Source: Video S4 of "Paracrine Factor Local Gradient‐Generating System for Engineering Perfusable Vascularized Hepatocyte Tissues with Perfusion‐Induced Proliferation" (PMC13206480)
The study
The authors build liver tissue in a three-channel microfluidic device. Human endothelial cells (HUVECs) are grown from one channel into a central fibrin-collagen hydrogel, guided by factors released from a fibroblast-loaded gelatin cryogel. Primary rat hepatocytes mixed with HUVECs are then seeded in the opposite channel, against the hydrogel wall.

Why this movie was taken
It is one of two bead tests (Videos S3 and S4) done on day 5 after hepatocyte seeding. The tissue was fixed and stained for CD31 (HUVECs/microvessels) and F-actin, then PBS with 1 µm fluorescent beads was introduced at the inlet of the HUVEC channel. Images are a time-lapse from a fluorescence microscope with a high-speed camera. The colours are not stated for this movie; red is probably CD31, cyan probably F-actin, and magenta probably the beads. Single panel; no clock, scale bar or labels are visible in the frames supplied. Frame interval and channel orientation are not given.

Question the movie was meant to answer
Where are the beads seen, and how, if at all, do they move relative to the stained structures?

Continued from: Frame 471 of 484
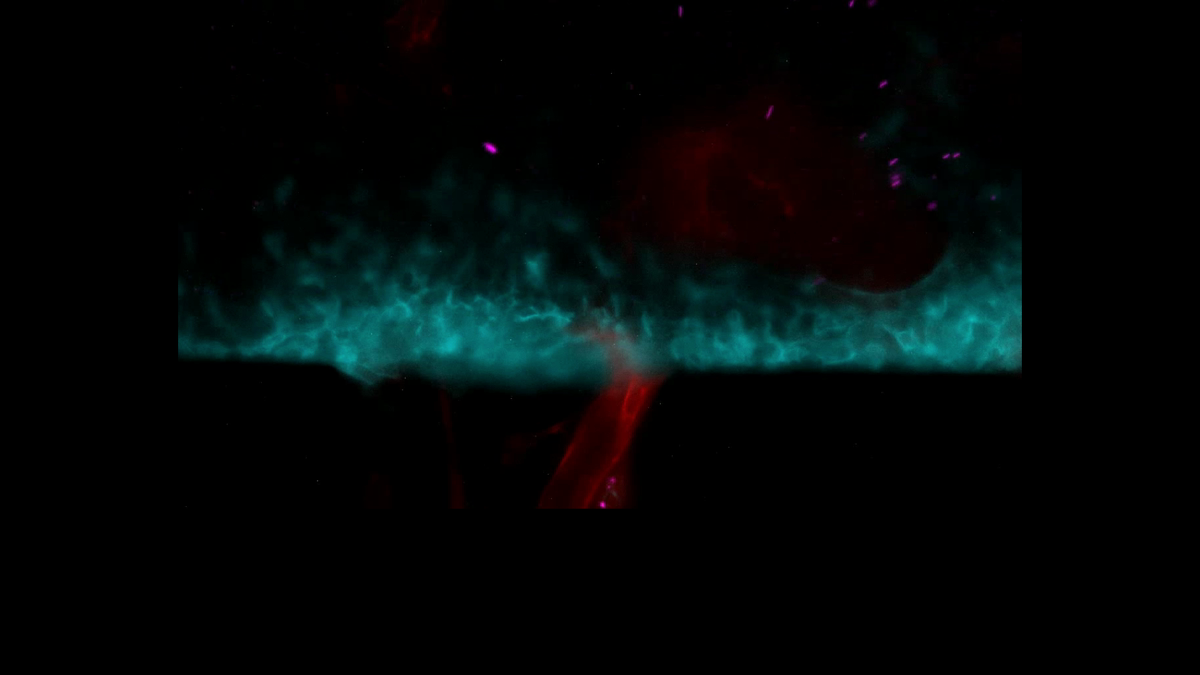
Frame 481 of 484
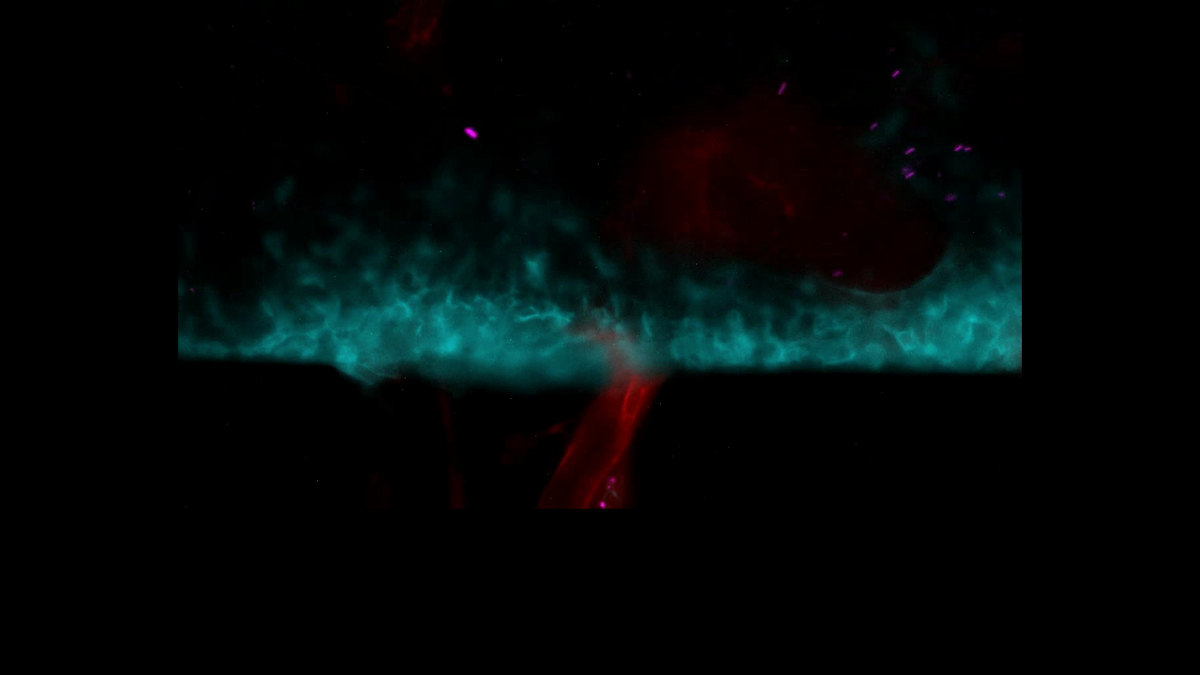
The local outlet is still feeding the same steady, layered fan as the movie ends, but no distinct bead emerges beside the F-actin-rich tissue. The bright bead or small cluster still moves almost as far as a streak at a similar distance from the source, across the CD31-positive region, so flow stays balanced on both sides.

The faint bead at the F-actin rim brightens and passes over the edge of the CD31-positive region without turning. It is nearer the source than these two, yet covers only about three-quarters of their distance, probably because cells or a channel surface slow the fluid at its depth. Beyond that region, a blurred bead moves about twice as far as one ahead and closes the gap.

Together, the outward paths still point to one lasting opening in the tissue, nearly straight ahead of the vessel as it leaves the gel. The vessel's beads remain stuck and none crosses, so perfusion through an endothelial lumen is plausible but not directly shown.

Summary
In this engineered liver tissue, endothelial cells form a thick CD31-positive vessel in the gel that meets an F-actin-rich, probably hepatocyte-rich, band. The tissue is fixed, so bead motion reports fluid movement, not cell activity. Beads beyond the band are already drifting outward in a coordinated fan when the movie opens, and they still are at frame 481. Their paths converge on one small patch of tissue just past the vessel's entry, nearly in line with the vessel. The fastest beads slow roughly in inverse proportion to distance, equally in all directions, as expected for a steady source feeding a shallow channel. Their speed multiplied by distance stays within about 10% throughout, so the flow is nearly constant. Beads at similar positions often move at different speeds, fitting layered flow at different depths. Bead supply fluctuates while flow persists: the outlet area clears by frame 51, refills by 81, lapses around 201, then receives clusters by 301 and 361. Beads inside the vessel outline never visibly move. Elapsed time cannot be given because the frame interval is unknown; the picture itself is renewed only every fifth frame.

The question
The movie answers this partly. Moving beads are seen on the hepatocyte side, fanning away from the F-actin-rich band and across the rounded CD31-positive region without turning at its edge (frames 11, 181, 361, 481). New beads near the source (frames 81, 116, 301, 361), two of them first visible within the outer F-actin-positive cells (frame 361), support local delivery through the tissue, rather than diffusion or broad seepage. A few beads lie within the gel vessel's outline, near its margin, but stay in place from frame 1 to 481. No bead is seen travelling along that vessel or crossing the band. In the companion bead test (Video S3), beads do travel along a CD31-lined vessel in the gel, follow it into the F-actin-rich band, and drift away on the far side. A lumen is therefore the more likely route here too, probably out of focus, but a leak beside the vessel remains possible.

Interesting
1. The flow originates almost straight ahead of the vessel, within its outline if its course through the gel is continued into the tissue, yet the visible CD31-positive extension bends the other way. The vessel may have an out-of-focus or weakly stained branch, or fluid may escape through a gap at the bend. I am fairly confident of the position, not of its cause. Confocal stacks with fast three-dimensional bead tracking could separate these.

2. The rounded CD31-positive region with a partial F-actin rim lies on the hepatocyte side. Seeded HUVECs may have formed a sheet or cavity there, though blurred signal from another depth could look similar. Beads pass its edge freely, so it is not a barrier at their depth; its identity is uncertain. Optical sections with endothelial and hepatocyte markers would help.

3. A thinner CD31-positive strand in the gel shows no beads, and only one outlet is evident. Many sprouts may lack open connections, but focus and the small field make this tentative. Perfusing fluorescent dextran at this spot, then imaging lumens throughout the gel, would test it.

